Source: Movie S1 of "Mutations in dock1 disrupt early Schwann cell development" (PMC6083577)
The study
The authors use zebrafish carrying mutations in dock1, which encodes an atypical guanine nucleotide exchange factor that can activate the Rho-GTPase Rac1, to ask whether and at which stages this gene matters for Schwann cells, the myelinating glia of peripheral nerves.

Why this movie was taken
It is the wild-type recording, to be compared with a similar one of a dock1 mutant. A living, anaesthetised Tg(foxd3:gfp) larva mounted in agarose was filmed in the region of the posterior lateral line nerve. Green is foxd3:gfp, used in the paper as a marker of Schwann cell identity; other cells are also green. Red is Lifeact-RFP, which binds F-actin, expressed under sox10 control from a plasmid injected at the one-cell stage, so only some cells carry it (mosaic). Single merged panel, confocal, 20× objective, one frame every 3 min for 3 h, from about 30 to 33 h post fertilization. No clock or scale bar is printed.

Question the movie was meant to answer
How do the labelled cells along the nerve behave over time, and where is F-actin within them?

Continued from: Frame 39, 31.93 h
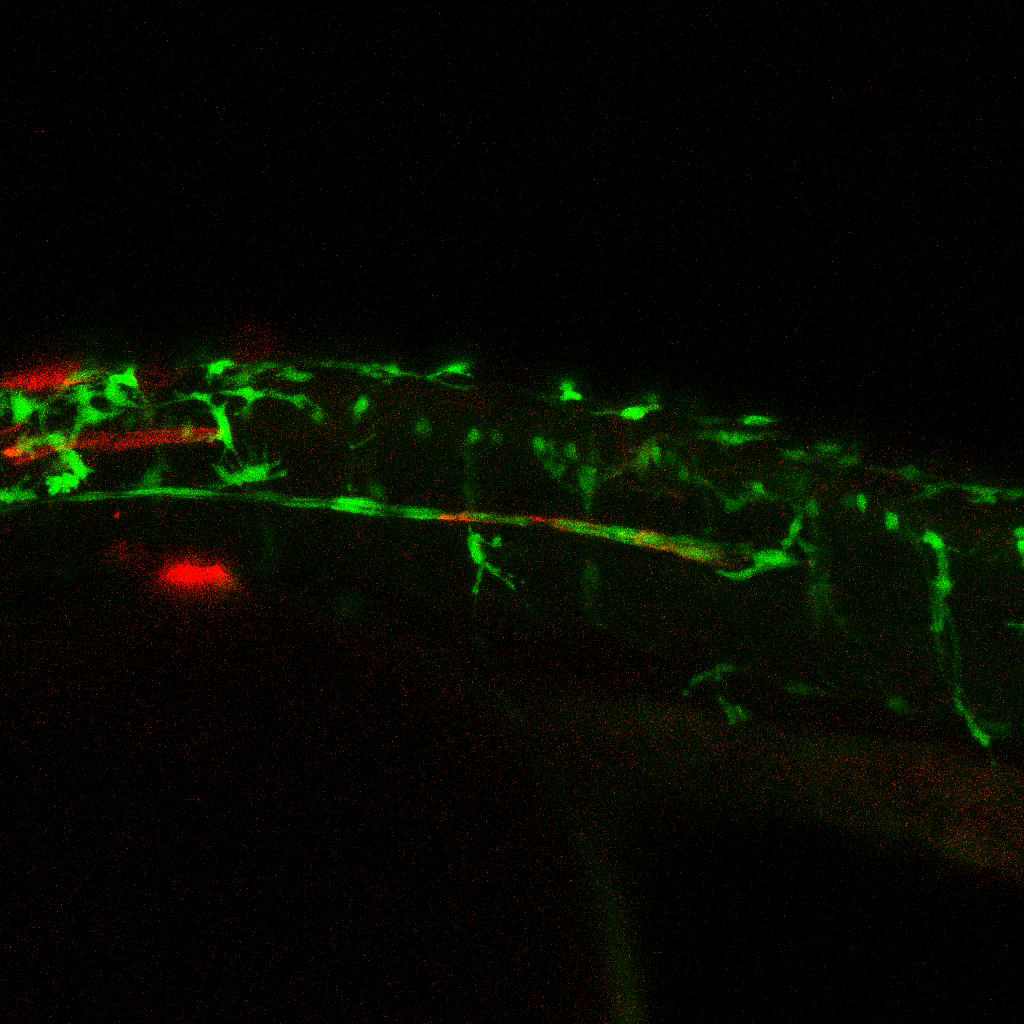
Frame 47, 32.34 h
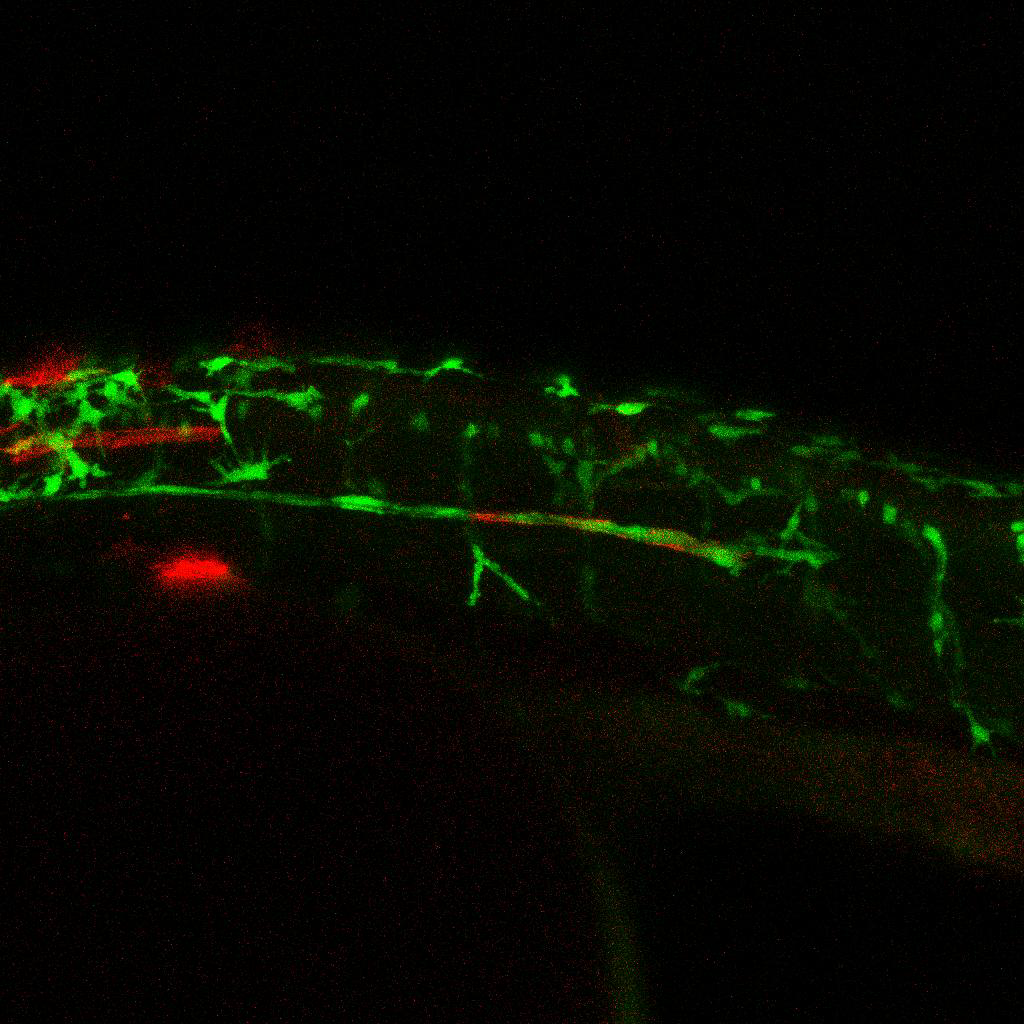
The foremost Schwann cell precursor rejoins its follower and then reaches tailward again. Its headward process first meets the marked cell's distal end, forming a loop with the nerve strand. Much of the GFP signal then leaves the compact body beside the segmental cells, falling there by about two thirds, and gathers at the marked cell's distal end, about 0.4 of a segment headward. Probably the leader's cytoplasm or cell body moved back through the process, although the marked cell's own advance may add to the mass.

What remains ahead is a thin GFP-positive rod extending past the segmental cells, with little visible connection to the mass by 32.34 h. Its forked look is misleading: the dorsal prong runs to the neighbouring segmental cell, and the rod itself may partly belong to that cell.

The Lifeact-marked cells advance by about a quarter of a segment at their rear and less at their front, then slow from about 32.2 h. The GFP-only cell body behind barely moves, but the strand joining it to them stretches without breaking. F-actin remains streaked along margins and in the rear taper; the rod shows no clear Lifeact.

The midway crest cell has resolved its branches into two long, straight processes, perhaps by retaining only some of its exploratory extensions.

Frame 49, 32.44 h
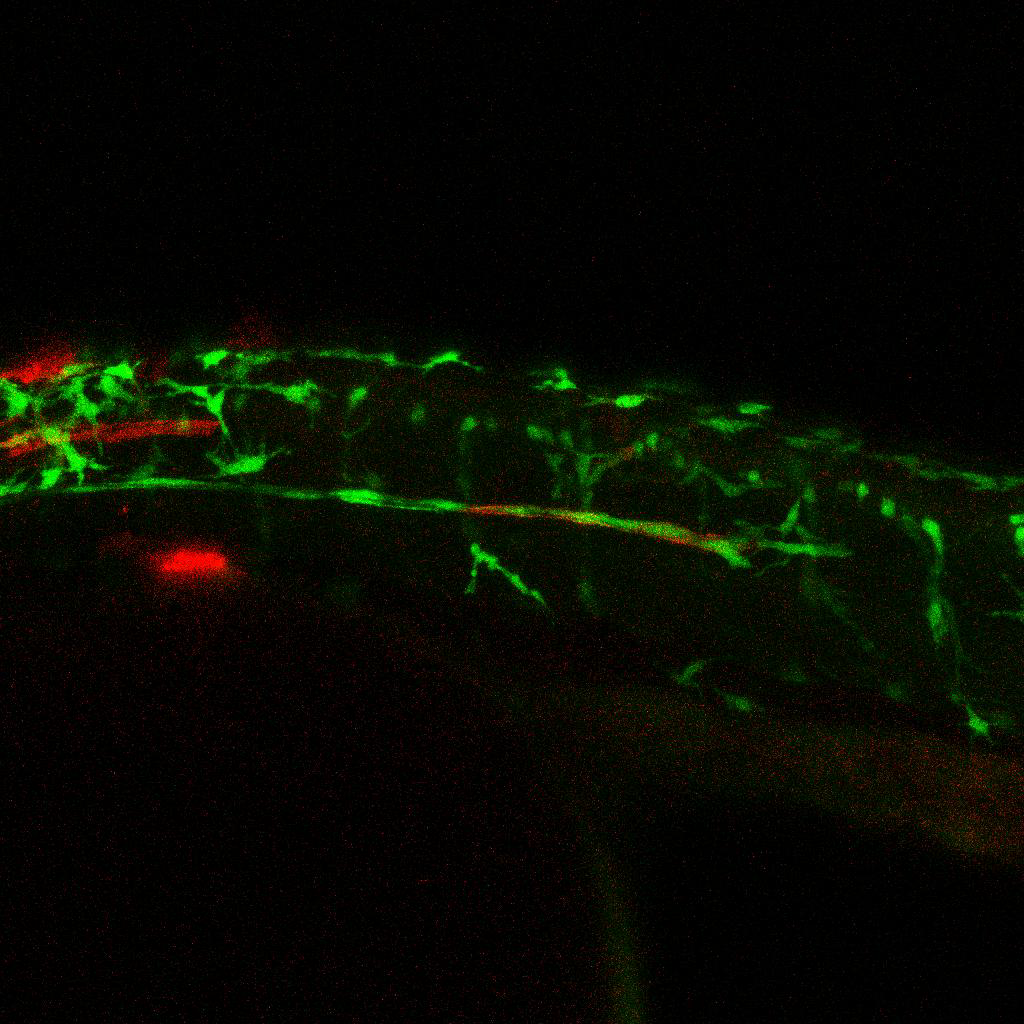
The foremost Schwann cell precursor is restoring contact between its separated parts. A fine GFP-positive filament, broken into spots three minutes earlier, now runs continuously from the rod headward and ventrally toward the GFP-rich mass at the marked cell's distal end, while that mass edges tailward to meet it. The filament probably re-forms the route by which the mass and the rod were joined before.

The rod itself reaches slightly farther tailward and looks single because the neighbouring segmental cell's process no longer lines up with its tip. That is not evidence that the leader has chosen a path. The rear taper and the GFP-only body behind hardly move.

Lifeact streaks along the followers' margins, and a faint narrow extension at the marked cell's distal end now projects beyond the mass toward the rod, so the marked cell may be sending out an F-actin-containing process of its own. The rod has no clear Lifeact signal.

The midway crest cell shifts into its more tailward ventral process, which lengthens slightly, while the headward one thins and shortens; both become knobbly, perhaps through small lateral protrusions. The fanned crest cell dorsal to the nerve remains outside the chain.

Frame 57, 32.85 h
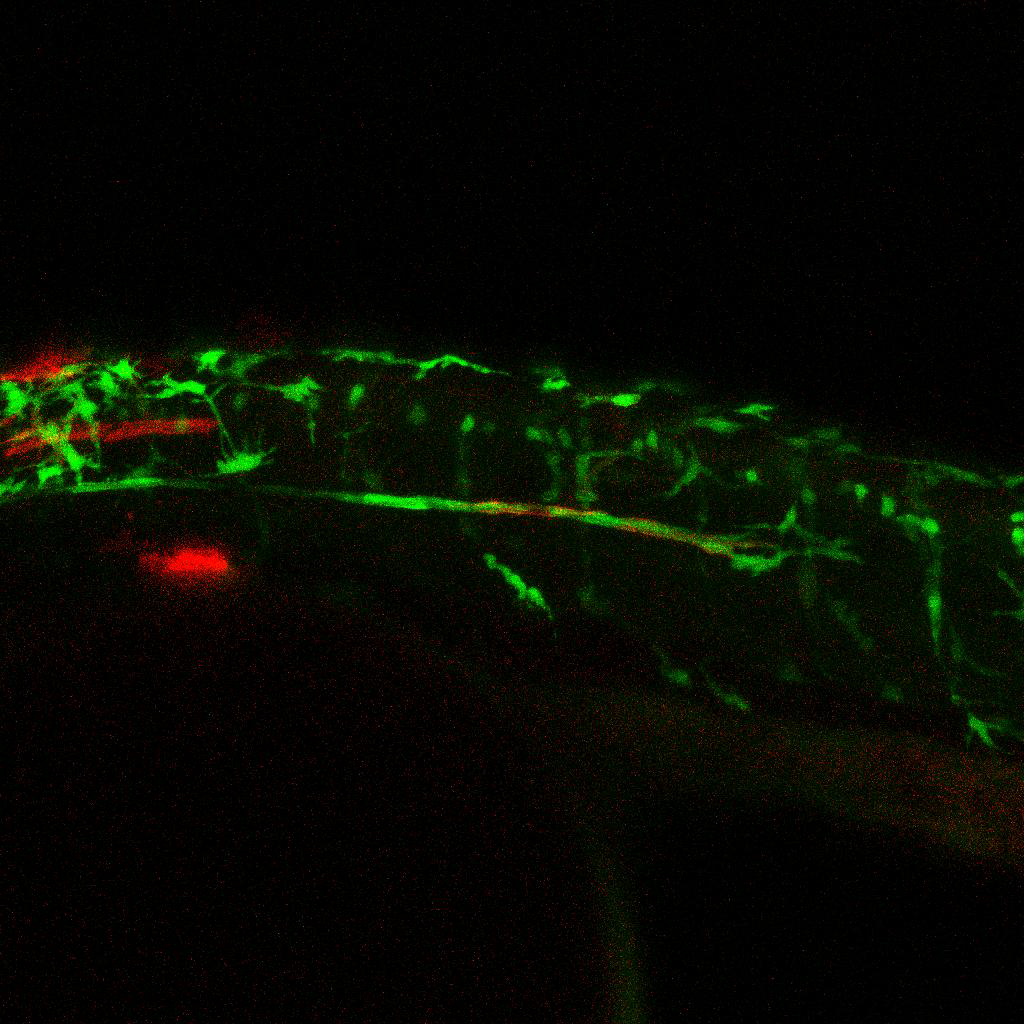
The foremost Schwann cell precursor re-forms its link and moves its body forward again, while the chain's outermost reach gains little. At the start of the interval the filament and the GFP-rich mass join, closing a loop ventral to the marked cell's end. GFP then spreads tailward along this loop and settles into a thick curved band by about 32.6 h, undoing part of the earlier headward shift. The strand from this band to the rod thins late in the interval. The rod's forked end is again mostly the neighbouring segmental cell's process lying beside it.

The marked cell's distal Lifeact extension becomes clearer above the band as a narrow point, consistent with F-actin supporting its own forward probing. The marked group's rear does not advance. Behind it, the GFP-only cell body, nearly stationary before, elongates and shifts tailward, mostly late in the interval, closing on the Lifeact-marked stretch. The strand behind that cell thins until it is barely detectable, so the chain may be linked there only by a fine process, or may be opening a gap.

The midway crest cell loses its headward process early on and becomes a compact, knobbly body farther ventrally. It has probably retracted that branch and moved along the retained one, leaving the nerve behind.

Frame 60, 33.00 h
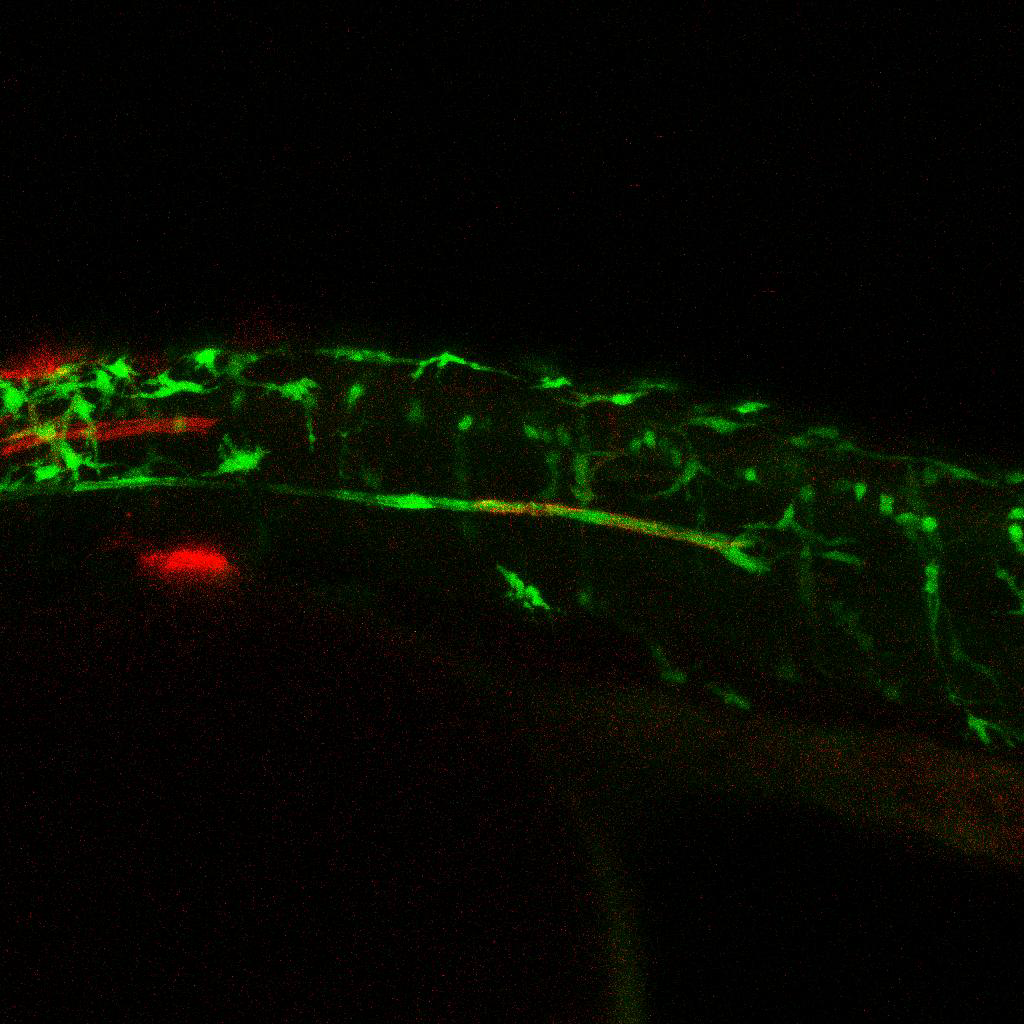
The leading Schwann cell precursor ends the recording by drawing back its front. The curved foxd3:gfp band contracts headward into a blunt mass against the marked cell's end, and its link to the rod ahead fades to background within the last nine minutes. The rod stays in place beside the segmental cell, so it is either a piece left joined by a strand too thin to see or largely that cell's own process. Some of the reach credited to the leader may therefore not be its own.

The marked cell's narrow Lifeact-positive point shortens to a stub at the same time, so both front cells give up ground together. F-actin otherwise stays streaked along the marked cells, whose bright rear hardly moves while its faint trailing end is drawn in. Behind, the GFP-only cell gathers into a spindle-shaped body. A faint strand still trails headward, favouring a thin connection over a gap.

The fanned crest cell above the nerve loses its long dorsal process, which had reached up to another crest cell, within about six minutes, leaving a stub, probably by releasing its attachment and retracting. The midway crest cell shortens mainly from its headward, dorsal end, consistent with rear retraction.

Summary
Schwann cell precursors colonise the lateral line nerve as a file of cells. Other work shows that they need axons and axonal Neuregulin (PMC3957165); neither is labelled here. Over 3 h the thick foxd3:gfp front advanced about 1.3 segments, judged against the segmental foxd3:gfp columns, after reaching about 1.6 at 31.8 h. Front and followers moved at different times. Until about 31.3 h the marked cells' rears came up by about 0.7 segment while their distal end stayed beside one column, shortening the marked group by about a quarter. Meanwhile a foxd3:gfp-only part, probably another cell, passed them, probing at 30.31 h and stretching out by 31.12 h. From 31.4 to 32.2 h the marked distal end covered about one segment, and then it nearly stopped. The leading cell halted beside segmental cells, extended a process back toward its follower (31.65–31.93 h), shifted GFP headward (by 32.34 h), moved it tailward again by 32.6 h, and retracted by 33.00 h. Other cells, probably crest derivatives, left the nerve ventrally.

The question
The movie answers the behaviour part well and the F-actin part only partly. Labelled cells advance tailward by drawing up rears, overtaking, extending and retracting (compare 30.00, 31.32, 31.93, 32.34 and 33.00 h). Connections between the foremost parts become undetectable at times (near 31.8, 32.34 and 33.00 h), so an unbroken chain is not shown at the front. F-actin is strong at the tapered rears of the marked cells from 30.00 h, lies along their margins throughout, and forms a distal spot until about 30.6 h. A faint narrow distal point returns after 31.6 h and is clearest near 32.85 h. The Lifeact signal on the nerve falls by more than half over the recording, probably through bleaching, so weak late F-actin could be missed. The foremost cell probably lacks the plasmid, so F-actin at the true front is largely unknown. The movie does not show that Rac1 or Dock1 drives any of this. In the companion dock1 mutant recording labelled cells also move tailward, and one larva of each cannot settle a difference in rate.

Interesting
1. The foremost cell stops where it meets segmental foxd3:gfp cells and extends back to its follower (31.53–32.34 h). It may be restoring contact with the file before moving on, or simply pausing behind the axons or primordium. Confidence is high for the halt and headward process, low for the purpose and for contact with the segmental cells. Test: label axons, primordium and single-cell membranes, resolve contacts in three dimensions, and ablate the follower or the segmental cell.

2. The marked distal end stays still for over an hour while its rear closes up and an unlabelled neighbour passes, and then it moves about one segment in 0.8 h. The file may exchange leaders, or one cell may have sent out an extension too poor in Lifeact to see. Confidence is high for the timing, moderate for overtaking. Test: mark each cell a different colour and follow leader identity.

3. Lifeact is rich in tapered rears (30.00, 31.12, 32.34 h), and rears advance in bouts. Actomyosin may draw up the rear, or the cell may be pulled by its neighbours. Confidence is high for the taper, low for contraction. Test: image a myosin reporter, inhibit myosin in single cells, or cut the chain by laser.

